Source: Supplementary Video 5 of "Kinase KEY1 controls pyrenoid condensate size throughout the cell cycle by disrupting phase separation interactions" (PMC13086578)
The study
The authors work with the single-celled green alga Chlamydomonas reinhardtii. Its pyrenoid is a condensate in the chloroplast, made of the CO2-fixing enzyme Rubisco and the linker protein EPYC1. They compare wild type with mutants in KEY1, a predicted protein kinase.

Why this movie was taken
It follows a living key1-1 mutant cell early in the light part of a 12 h light, 12 h dark cycle. Four panels, left to right, show 1, 2, 3 and 4 h after lights on. The movie steps through depth, not time: the frames are successive confocal slices, shown together for all four hours. The caption gives 400 nm between slices (the methods say 300 nm). Magenta is chlorophyll autofluorescence, marking the chloroplast. Green is a Venus-tagged pyrenoid protein: the frames say EPYC1-Venus, the caption says RBCS1-Venus (Rubisco), so which one is unsure. White arrows were added by the authors. Scale bar 5 µm.

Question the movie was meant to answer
Where in the chloroplast is the green-labelled protein, and how does its distribution compare between the four hours?

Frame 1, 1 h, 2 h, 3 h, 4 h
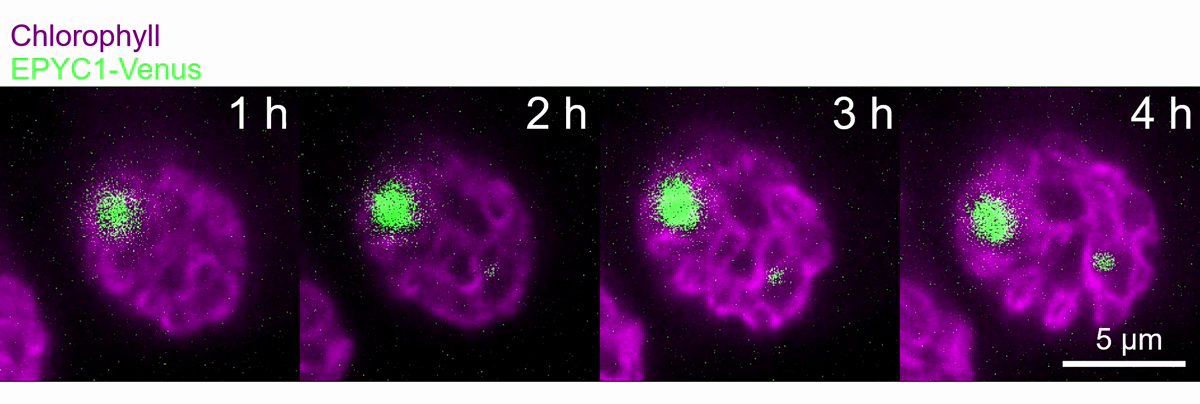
A Chlamydomonas cell has a single cup-shaped chloroplast, with a pyrenoid normally at the base of the cup. There, the linker EPYC1 holds Rubisco in a liquid-like condensate. In wild-type cells, thylakoid-derived tubules deliver concentrated CO2 into this matrix, and a starch sheath limits its escape. Known pyrenoids partly dissolve and re-form around division, so their number and size depend on how strongly the linker binds Rubisco. Phosphorylation of EPYC1 could plausibly tune that binding, and a mutant lacking the predicted kinase KEY1 tests whether such control matters. Since either EPYC1 or Rubisco carries the Venus tag, I read its signal simply as pyrenoid matrix.

In this slice, the key1-1 cell keeps most of its visible matrix in one large condensate, about 2 µm across, near one edge of the chloroplast at all four hours. A much smaller punctum lies across the chloroplast, in a chlorophyll-poor pocket between thylakoid-rich lobes. It is undetected here at 1 h, faint at 2 h, denser at 3 h and clearest at 4 h. That could mean matrix is accumulating at a second site, but a single plane cannot exclude an earlier punctum at another depth. Differences in the large condensate's brightness may likewise reflect where the slice cuts it.

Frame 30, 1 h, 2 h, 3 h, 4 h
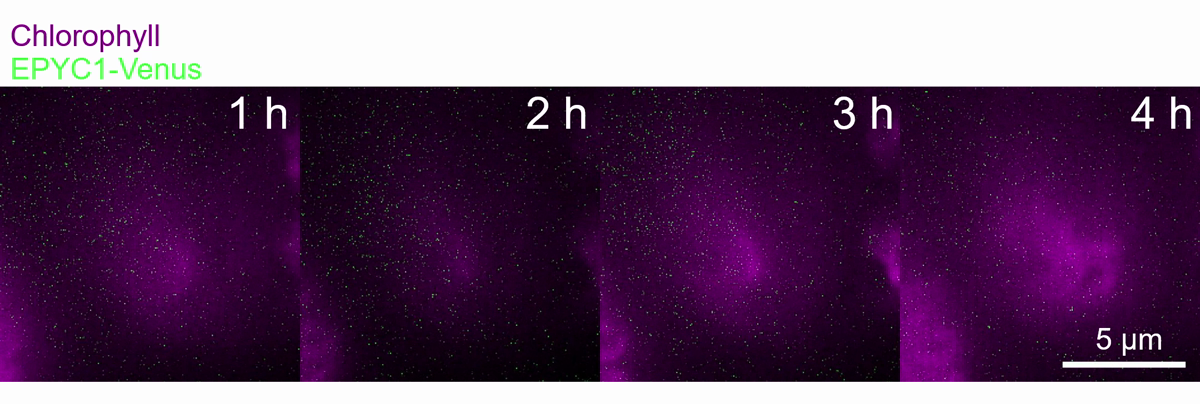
The pyrenoid matrix has not dissolved between these frames. The view has moved in depth to a plane grazing one face of the cell, where the key1-1 chloroplast gives only blurred chlorophyll signal and holds no resolved condensate at any of the four hours. Both the large condensate and the small punctum therefore lie deeper in the cell, as expected for compact bodies enclosed by the chloroplast. The scattered Venus pixels are several times denser over the side where the large condensate lies than far from it, and thin out gradually with distance. Most of those near the cell are therefore probably out-of-focus light from that condensate, on a sparse background of detector noise, and are not evidence of a dispersed pool of matrix protein.

At 4 h, thylakoid-rich lobes are already partly resolved in this plane, while at 1 to 3 h they remain mostly haze. The cell may have grown in the light, but the neighbouring cell is also brighter at 4 h, so a focus shift is at least as likely. Matching slices may thus not cut the same depth, and the small punctum's apparent rise over the hours needs checking through the whole stack.

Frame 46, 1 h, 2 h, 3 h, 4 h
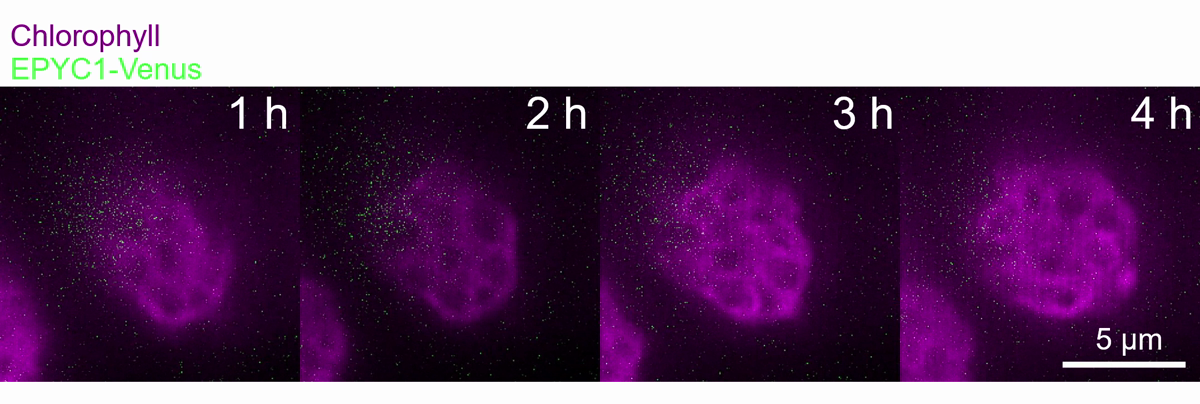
The focal plane has entered the chloroplast's outer layer, where the key1-1 cell packs thylakoids into a chlorophyll-rich mesh around rounded, chlorophyll-poor holes roughly 0.5 to 1 µm across. These holes could be stromal starch granules pushing thylakoids aside, or gaps between lobes filled with cytosol and mitochondria; chlorophyll alone cannot tell. No hole holds a distinct Venus body at any hour, so a chlorophyll-poor space is not by itself a site of matrix condensation.

Venus signal now gathers as a diffuse patch on one side of the cell, strongest at 1 and 2 h, and spills past the chloroplast edge. It is probably blur from the large condensate deeper down, now nearer the focal plane.

The mesh resolves first at 4 h, then at 3 h, and last at 1 and 2 h, confirming that the stacks are offset in depth or that the cell's size or shape differs. The weaker patch at 4 h therefore does not show matrix loss.

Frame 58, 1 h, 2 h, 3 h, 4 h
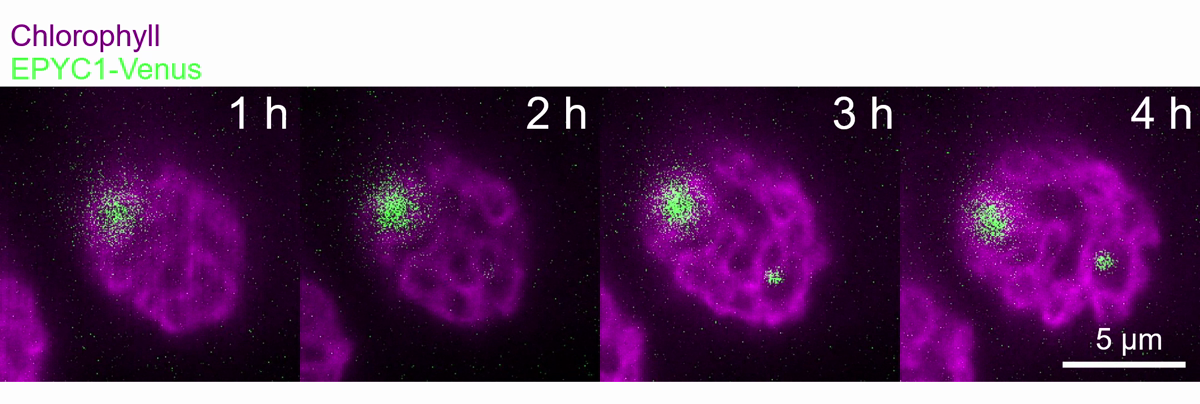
The key1-1 cell holds its matrix in two separate bodies at 3 and 4 h. As the slices go deeper, the diffuse Venus patch sharpens into the large condensate at all four hours, supporting blur as its source. Across the chloroplast, a compact punctum, under 1 µm wide, now lies in a thylakoid-bordered pocket at 3 and 4 h. At 4 h it does not fill this pocket, so the thylakoids are not simply moulding it. The remaining space may hold stroma or starch, which this movie does not label.

At 2 h only sparse Venus pixels mark roughly that site, and at 1 h nothing distinct does, although the large condensate is already visible in both. A second condensate growing after lights on would fit, either by new nucleation or by gaining protein from the dilute pool. Too much matrix stickiness without KEY1 could favour this, but that is a guess. At 1 and 2 h the punctum may simply lie deeper, so the remaining slices must decide.

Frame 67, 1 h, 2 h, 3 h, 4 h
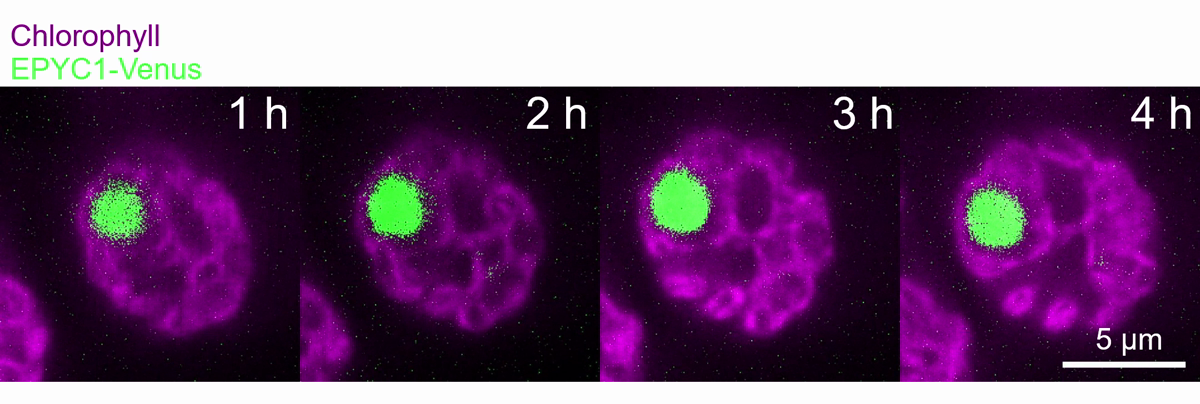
The key1-1 cell's small condensate is a compact body, and it appears to hold less matrix at 2 h than later. As the slices go deeper, its Venus signal fades out at 3 h and nearly so at 4 h. At 2 h it rises only slightly before spreading into faint specks, never reaching the density seen at 3 and 4 h. This favours gain of matrix protein after 2 h over the earlier idea that the 2 h punctum simply lay deeper, though deeper slices could still change that. At 1 h no punctum has appeared, but that stack probably lags in depth, so absence is unproven.

The large condensate sharpens into a rounded body, about 2.1 µm across at 1 h and 2.4 to 2.5 µm at 2 to 4 h, bordered by chlorophyll-bearing membranes, most clearly at 4 h. It therefore persists while the second body becomes detectable. Its roundness fits surface tension in a liquid-like matrix, but its near-saturated signal cannot show whether it donates protein. Fresh synthesis or recruitment from the dilute pool remain alternatives.

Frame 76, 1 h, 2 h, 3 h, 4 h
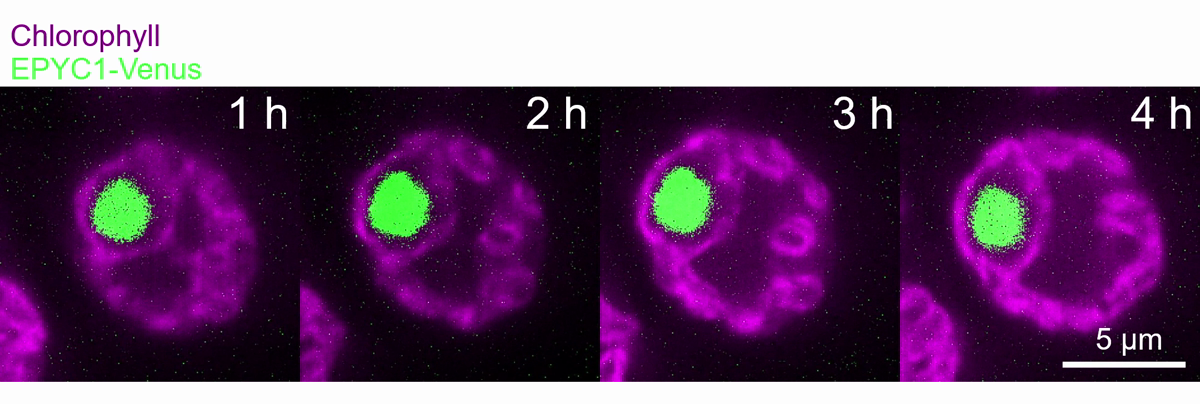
The key1-1 cell's main condensate sits in its own compartment inside the chloroplast, separated from the cell interior by a chlorophyll-bearing layer. These deeper slices cut through the hollow of the cup, where the nucleus and cytosol normally lie. No Venus body appears there, consistent with matrix being confined to the chloroplast. A chlorophyll-poor gap rings much of the condensate, clearest at 3 and 4 h. A starch sheath probably occupies it, as around wild-type pyrenoids, though unlabelled stroma would look the same.

The small punctum's last specks disappear at 2 and 4 h, and none returns deeper at 2 or 3 h. This strengthens the reading that the second site held little matrix at 2 h and more later. At 1 h none has appeared even though the hollow is now opening there too, so a depth lag becomes a weaker explanation, though the remaining slices still matter. The large condensate persists at every hour; its slightly narrower profile at 4 h probably means the slice has passed its widest part, not that it is dissolving.

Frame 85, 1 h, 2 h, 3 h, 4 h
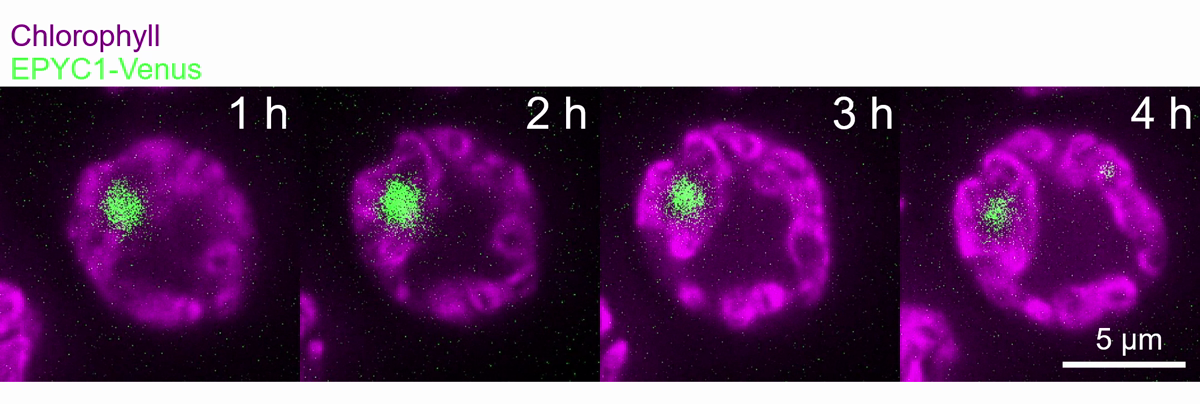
At 4 h the key1-1 chloroplast holds matrix at what is probably a third site. Faint Venus specks gather into a small punctum within the thylakoid-rich wall, across the hollow from the large condensate. It arises after the earlier punctum had faded out, so it is more likely a separate body than the same one re-entering focus. The matching region shows no such cluster at 1 to 3 h, but the 4 h stack runs ahead in depth, so deeper slices there could still reveal one.

The large condensate is not dissolving. The slices are leaving its far side, and its signal thins into specks at every hour, first at 4 h and last at 2 h, while thylakoid lobes close in around it, most clearly at 3 and 4 h. It is therefore a bounded, compact body. Because the 1 h condensate now fades ahead of the 2 h one, a depth lag hardly explains the missing first punctum at 1 h.

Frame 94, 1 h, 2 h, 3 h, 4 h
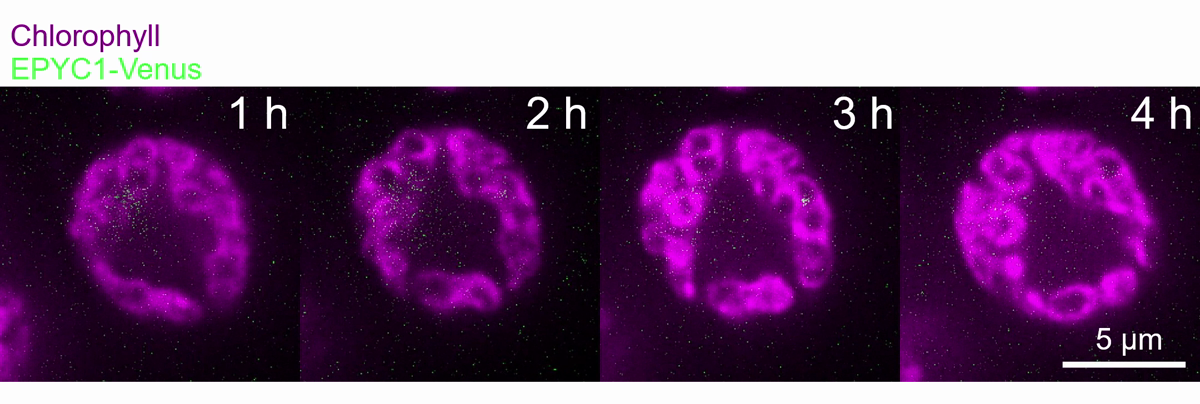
The key1-1 cell also carries the extra matrix body at 3 h, so this site is not exclusive to 4 h. As the slices go deeper, a compact Venus punctum, about 0.5 µm wide, appears in a thylakoid-bordered pocket of the wall across the hollow, then fades to specks. The 4 h punctum brightens and fades the same way. Each is thus a small enclosed body, and together with the large condensate and the earlier punctum it probably makes three matrix sites at both hours. The punctum lies farther round the wall at 4 h than at 3 h. The chloroplast as a whole is also turned, by about 15 to 20° in the plane, and the large condensate and first punctum are displaced in the same sense. One body carried round as the cell rotated is therefore the simplest reading.

At 2 h a few faint specks now mark a similar part of the wall, perhaps the start of a punctum; at 1 h nothing distinct has appeared. That fits more matrix outside the main pyrenoid at later hours, but deeper slices could still change it.

The large condensate has nearly left the plane at every hour. At 4 h a thylakoid ring with a chlorophyll-poor centre closes beneath it, holding little Venus.

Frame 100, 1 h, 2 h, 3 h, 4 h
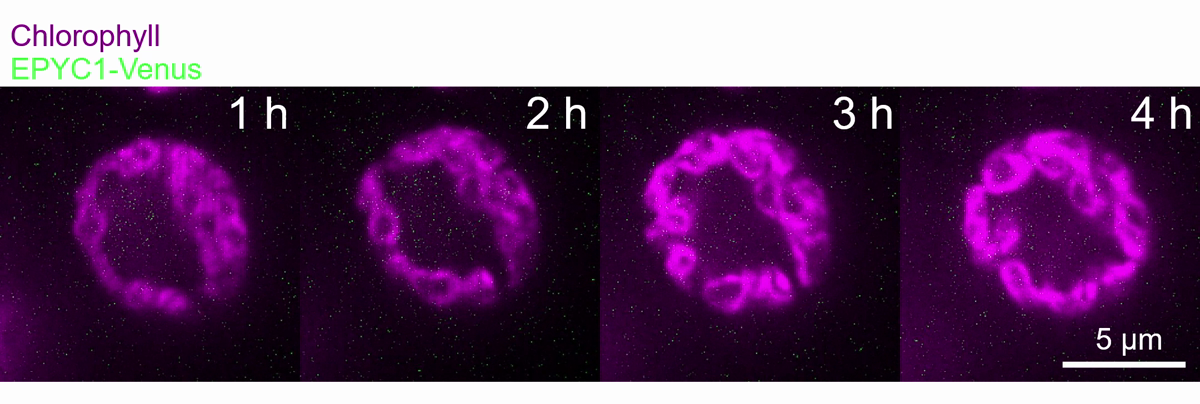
The key1-1 cell already carries the extra matrix body across the hollow at 2 h, but with less matrix than later. As the slices go deeper, the few specks there sharpen into a compact Venus punctum within the thylakoid-rich wall, then thin to faint specks. It closely matches the 3 h position, so a single body persisting from 2 to 3 h is likely. Summed through its slices, its Venus signal is roughly a third of that at 3 h and a fifth of that at 4 h, so this site probably gains matrix, although clipped brightness makes these ratios rough. It comes into focus about two slices later at 2 h than at 3 h, more than the large condensate's lag of under one slice, so a slight tilt of the cell probably contributes besides any depth offset.

At 1 h nothing distinct has appeared. Because the large condensate's residual blur fades at similar depths at 1 and 2 h, condensation there between those hours is plausible, but deeper 1 h slices must be checked.

The large condensate is now essentially out of plane at every hour. Many thylakoid-bordered loops in the wall contain no distinct Venus body, so matrix occupies only a few of the available pockets.

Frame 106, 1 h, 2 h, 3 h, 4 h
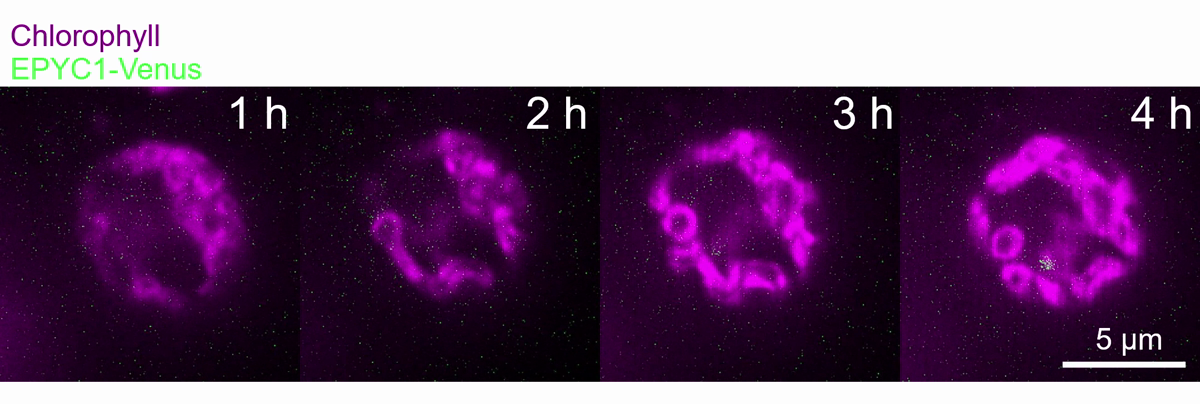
The key1-1 cell at 4 h has a further compact Venus body, probably its fourth matrix site, and at 3 h faint specks begin to gather at a similar place. This body comes into view after the wall puncta have faded, so it is more likely separate than a return of one of them. It lies at the inner side of the thylakoid ring profiles, apparently within the hollow. Matrix in the cytosol would be unexpected. Chlorophyll haze is now rising across the hollow at every hour, so the punctum probably sits in chloroplast just below this plane, where the far side of the cup begins to close the cavity.

At 2 h this site shows nothing distinct, but that stack may lag. At 1 h the wall is already blurring away on one side without having shown any small punctum, which strengthens the case that the extra bodies form or enlarge after 1 h; the last slices must still be checked.

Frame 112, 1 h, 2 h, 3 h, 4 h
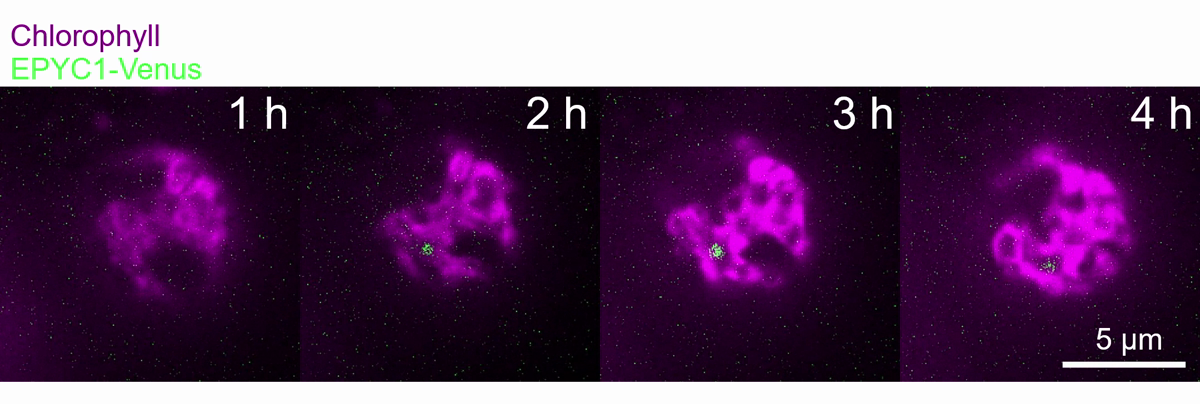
The key1-1 chloroplast holds this further matrix body at 2, 3 and 4 h, in nearly the same place, so one condensate probably persists at a fixed site. As the slices go deeper, thylakoid-rich chloroplast closes across the hollow and encloses the Venus punctum in a pocket where it meets the wall. This supports the earlier reading that the body lies in the chloroplast, not the cytosol. The punctum peaks and begins to fade at 4 h while it is still sharpening at 2 and 3 h, as the depth offset predicts. It looks smaller at 2 h than at 3 h, but may not yet have reached its widest slice.

At 1 h the chloroplast is closing the hollow much as at 2 h, yet no punctum appears at the matching site. Depth lag is therefore a weak explanation, and condensation between 1 and 2 h becomes more likely, either by nucleation or by growth of a body too faint to detect. Whether the protein comes from the dilute pool or the large condensate remains unresolved.

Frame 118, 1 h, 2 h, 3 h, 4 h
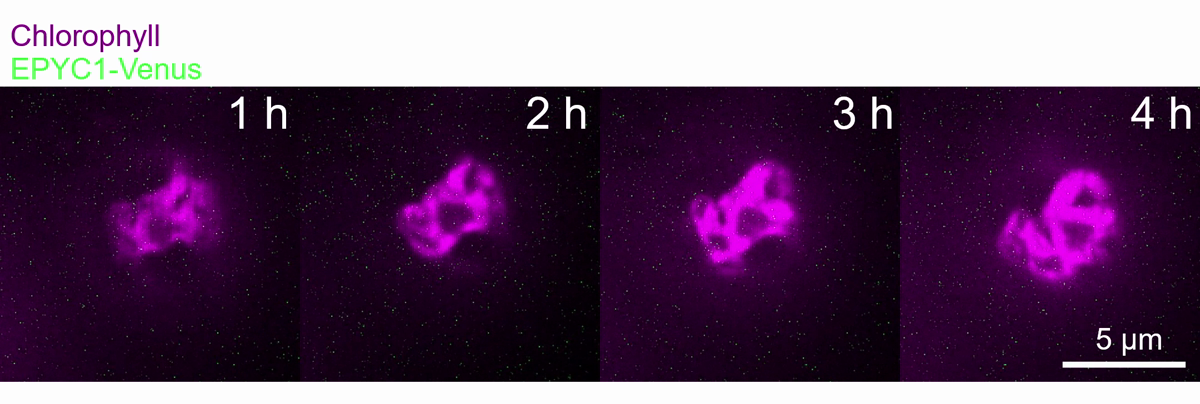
The key1-1 cell's last visible condensate is a small closed body: its Venus signal thins to specks and disappears at 2 and 4 h, leaving only a few specks in its pocket at 3 h. The 2 h punctum faded without ever matching the size or density of the 3 h one, so the smaller profile noted earlier was not just an incomplete pass through it. Growth from 2 to 3 h is likely, although the coarse slice spacing makes the sizes approximate.

At 1 h the chloroplast now shows a similar narrowing mesh around a central chlorophyll-poor hole as at 2 and 3 h. It has therefore passed the matching layer without showing a punctum, and depth lag is now hard to defend. A body too small or dim to detect remains possible, especially as chlorophyll is also dimmest at 1 h. The central hole holds no distinct Venus body at any hour, so matrix again condenses in only some of the spaces between thylakoids.

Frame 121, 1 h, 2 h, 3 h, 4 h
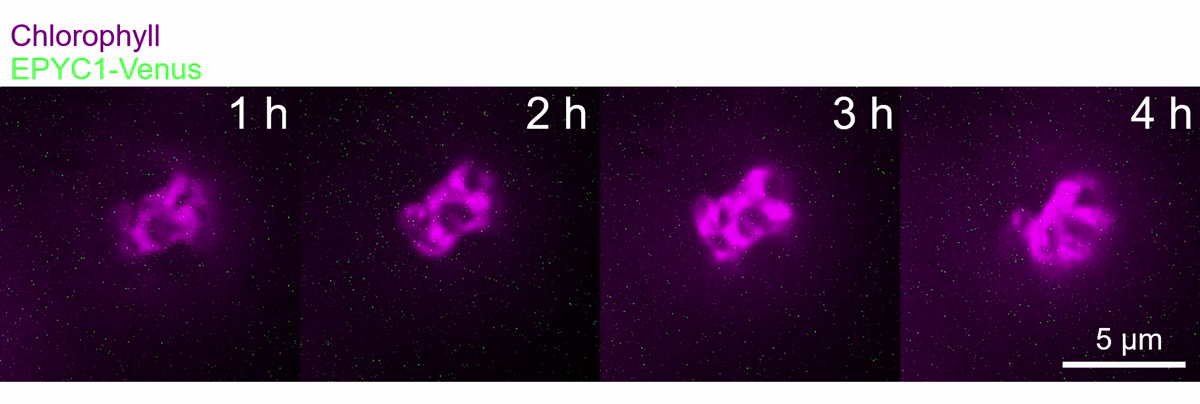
The key1-1 chloroplast contains thylakoids but no detectable matrix condensate at this end of the cell, at any of the four hours. As the slices approach the cell's far face, the chlorophyll mesh shrinks and blurs, most at 4 h, where the stack runs ahead and the lobes thin out at their edges. The chlorophyll-poor pockets between lobes hold only Venus pixels as sparse as those outside the cell, so these are noise rather than matrix. The last few specks in the 3 h pocket have gone too, confirming that the body there was closed.

The 1 h chloroplast is now nearly traversed and has shown only the large condensate. Against the puncta seen across the chloroplast at 2 h, and the denser ones at 3 and 4 h, this supports extra sites forming, or growing into detectability, after 1 h. The large condensate persists throughout, so it has clearly not dissolved wholesale, but whether it lost some protein to the new sites cannot be judged from its near-saturated signal.

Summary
In Chlamydomonas, EPYC1 condenses Rubisco into the pyrenoid matrix inside the cup-shaped chloroplast, where CO2 is concentrated. Other work reports that KEY1 phosphorylates EPYC1 and is needed for a single pyrenoid (PMC13419457); phosphorylation is not tested here. Through the slices, this key1-1 cell keeps one rounded condensate, about 2.4 to 2.6 µm across at its widest, at one side of the chloroplast from 1 to 4 h after lights on.

At 1 h that is its only detected matrix body. By 2 h, three small, weak puncta lie elsewhere in the chloroplast, in thylakoid-bordered pockets. At 3 and 4 h there are again three, each with more Venus signal, roughly two- to five-fold more at 4 h than at 2 h. Allowing for a turn of the cell by about 20° between 3 and 4 h, all of them keep their positions relative to the main condensate to within about 0.4 µm, so they are probably the same three bodies. They appear at different depths, and none is seen in the open hollow of the cup or in the thylakoid mesh at the far face. Extra sites therefore probably form, or grow into detectability, after 1 h without the main condensate dissolving. Whether their protein comes from that condensate, the dilute pool or new synthesis is unknown.

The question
The movie answers this partly. The Venus-tagged protein sits mainly in one large chloroplast condensate at every hour, with small extra puncta from 2 h that are denser at 3 and 4 h. The first two frames above show the first punctum: faint at 2 h, compact at 3 and 4 h, absent at 1 h. The third shows a wall punctum at 4 h, the fourth another at 4 h with specks at 3 h, and the last shows none.

The pattern of one body, then four, is fairly clear. The whole cell depth is sampled at 1 h, and puncta as bright as those at 2 h should have shown there, but dimmer ones could be missed. Exact amounts are uncertain because the cell turns, the stacks do not match perfectly and bright Venus signal is clipped. With one cell and no wild type here, KEY1's role cannot be judged from this movie alone. In a companion movie of unsynchronised cells, a wild-type and a KEY1-rescued cell each hold one condensate and a key1-1 cell several. The tag's identity remains unsure.

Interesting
1. Small and large condensates coexist, and the puncta gain signal from 2 to 4 h instead of shrinking. In wild-type daughter cells that form a pyrenoid de novo, small puncta shrink while larger ones grow, resembling Ostwald ripening (PMC10473226), and KEY1 is thought to promote the exchange this needs (PMC13419457). Slow exchange without KEY1 would fit; thylakoid barriers or continued protein supply might also contribute. Coexistence is well supported in this cell; the cause is a guess. Bleaching one body and tracking exchange with the others, with and without KEY1, would test it.

2. Matrix occupies only a few of many thylakoid-bordered pockets, and the sites probably persist from 2 to 4 h. Local seeds, such as membrane proteins that bind Rubisco, could define where it condenses. I am moderately sure of the selectivity and persistence, and unsure of the mechanism. Imaging tagged tether proteins alongside the matrix, or deleting them in key1-1, would test it.

3. Chlorophyll fluorescence is brighter at 3 and 4 h than at 1 and 2 h, but does not rise steadily: through the near half of the cell it is lowest at 2 h, when the neighbouring cell is dim too. Imaging conditions therefore probably contribute, alongside any chlorophyll synthesis or changed fluorescence yield, so confidence in a biological rise is low. Extracted chlorophyll per cell and fluorescence lifetimes, measured hourly, would separate these.

